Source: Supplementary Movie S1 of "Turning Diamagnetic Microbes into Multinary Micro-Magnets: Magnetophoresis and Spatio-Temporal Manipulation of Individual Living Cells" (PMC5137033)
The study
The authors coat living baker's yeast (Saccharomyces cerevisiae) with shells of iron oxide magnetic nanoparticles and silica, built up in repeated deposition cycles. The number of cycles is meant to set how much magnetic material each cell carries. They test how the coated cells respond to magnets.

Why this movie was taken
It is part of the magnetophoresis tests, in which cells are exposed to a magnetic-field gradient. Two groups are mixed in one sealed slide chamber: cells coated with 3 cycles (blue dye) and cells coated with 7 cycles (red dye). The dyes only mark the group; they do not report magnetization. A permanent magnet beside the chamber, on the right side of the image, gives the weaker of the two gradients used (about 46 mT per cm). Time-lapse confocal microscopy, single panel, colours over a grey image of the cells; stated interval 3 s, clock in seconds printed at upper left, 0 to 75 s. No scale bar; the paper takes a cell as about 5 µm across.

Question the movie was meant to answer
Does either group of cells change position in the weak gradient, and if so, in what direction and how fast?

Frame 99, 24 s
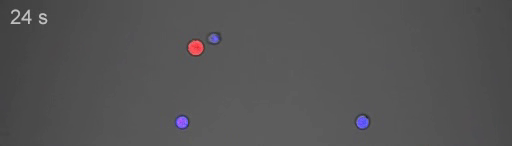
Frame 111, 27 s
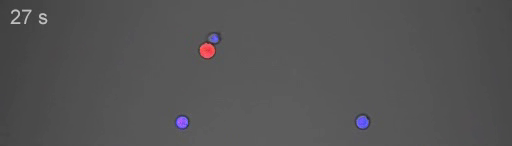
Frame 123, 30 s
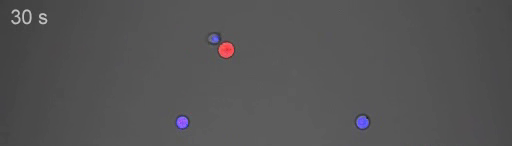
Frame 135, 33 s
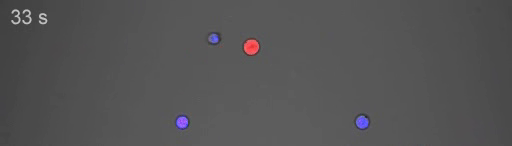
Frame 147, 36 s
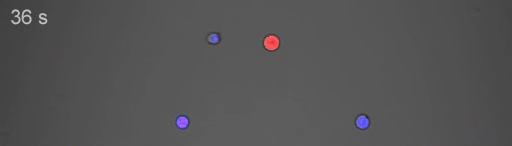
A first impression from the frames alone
The collision leaves a permanent sideways offset about equal to hard contact, so the cell slid around its neighbour rather than flowing past or climbing over it. Before contact, the 7-cycle cell's line would have passed the neighbour's centre at roughly 0.4 of its diameter. Afterwards it runs on a nearly parallel line at roughly 0.9 diameter, close to the sum of the two radii, and does not drift back. Smooth spheres passing slowly in viscous fluid without touching should separate on a mirror image of the approach path. The lasting offset therefore points to real contact, surface roughness or a short-range repulsion between shells. It also weakens the notes' idea that the cell rode up over its neighbour. A fixed cell acting as a bumper is the principle of size sorting in post arrays, so stuck cells could distort magnetic sorting.

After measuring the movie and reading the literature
A bumped yeast cell stays on shifted line
In the one collision filmed, a magnet-pulled yeast cell met a stuck cell, went around its side and left on a parallel path shifted by about half a cell width, as contact in slow viscous flow is already known to do.

The limits come first. This is one collision, 1 of 1, by one cell in one movie. Height, faster imaging, other offsets and other coats could not be tested, so the cause of the sideways shift is inferred.

What is seen is clear. A yeast cell with seven magnetic coats is pulled steadily to the right and meets a three-coat cell stuck in the chamber. I tracked both at every clock step. The mover comes in on a straight line that would pass 6.7 +/- 0.5 px from the stuck cell's centre. It leaves on an almost parallel line at 13.9 +/- 0.6 px. The step is 7.3 +/- 0.7 px, nearly half its fluorescent diameter, and most of it lasts 30 s, although the offset relaxes by about 2 px in the first 6 s. The first reader's 0.4 and 0.9 diameters are right. The stuck cell does not jump, and the mover slows to about 60% at contact. Free movers in the strong-field movie wander by up to 3.4 px over 9 s, with 5.8 and 6.4 px at two track starts; the change here is 8.8 px.

Contact is the best explanation. The closest sampled distance, 13.8 px, matches the exit offset and the sum of the two dark-rim radii, about 14 px. A steady pull plus a hard core reproduces the path, but lags by up to 4.5 px in timing. Smooth bodies that never touch would leave on a mirror image of the approach. The coats look rough in electron micrographs, which makes contact plausible. The mover is never seen over its neighbour's centre, so full climbing is excluded in projection; a small lift is not.

A soft magnetic repulsion remains a rival. In the strong-field movie one pair of moving cells separated sideways by 10 px without touching, and the other pair, passing at a similar distance, did not. In the collision itself only a weak dipole is tolerated. I put contact at about 78% and soft repulsion as main cause at about 15%.

The source text found by searching does not discuss the encounter, though Figure 3c plots the bent track with the cells together at 30 s. The rule is already published: collisions inside a critical offset always leave at that offset (PMC4985627), and magnet-driven beads have been sorted this way (PMC7287841). Only the setting is new, a stuck coated yeast cell in place of a post. It is a real but ordinary event.

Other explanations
1. Non-contact magnetic (dipole) or other soft repulsion as main cause: about 15%. For: a rough estimate makes dipole force at contact comparable to the drive (inference); an out-of-plane dipole with no hard core gives rms Y 1.05 px, close to contact; pair A in S2 moves apart without touching, fit strength 2.0-2.1 +/- 0.3-0.4. Against: with a hard core the collision prefers weak coupling (best about 0.1 in-plane, 0 out-of-plane; clearly worse from 0.3 up); pair B in S2 passes at 27-29 px with no sideways separation (fit 0.5 +/- 0.7 or -0.25 +/- 0.7); pair A is at a track start, where a second S2 cell with no near neighbour also deviated by 5.8 px. S2 is therefore inconsistent: 1 for, 1 against.
2. Partial ride-up on the flank (about 25%, compatible with contact). For: the faster step after release; projected distance is insensitive to a small lift. Against: red diameter stays 15.9-16.3 px. Needs z.
3. Spontaneous wander (about 5%). For: 4-6 px excursions occur in S2. Against: this is the largest, coincides with contact and slowing, and lasts 30 s.
4. Stage or display artefact (under 1%): stuck cells do not jump.
5. Smooth, reversible passage without contact (about 1%): the exit path is not the mirror image of the approach.

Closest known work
Nearest: PMC4985627 (opened), particles driven by gravity past posts. Collisions with b_in <= b_c are irreversible and always leave at b_c; those with larger b_in are symmetric. Same: rule and outcome. Differs: posts, mm beads, gravity, many collisions.
PMC7287841 (opened): magnet-driven beads rounding pillars, with the same critical collision parameter. Differs: pillars, 10-40 um beads.
PMC5137033 (source, opened): plots the bent track, does not discuss it.
PMC11427765 (not opened): by its abstract, magnetic fractionation of yeast; no collision mentioned there.
Left as new: only the setting, one magnetically coated yeast cell bumping a stuck coated yeast cell.

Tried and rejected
Sliding local step scan: too noisy, contaminated by the real step; replaced by per-step and 9 s deviations. Second deflection of the same cell at 63-69 s beside a faint fixed speck at (478, 9): not counted as a repeat, since the speck's height and nature are unknown. Dipole fits give no unique strength and disagree between events. Searches for pair-collision roughness papers gave nothing closer.

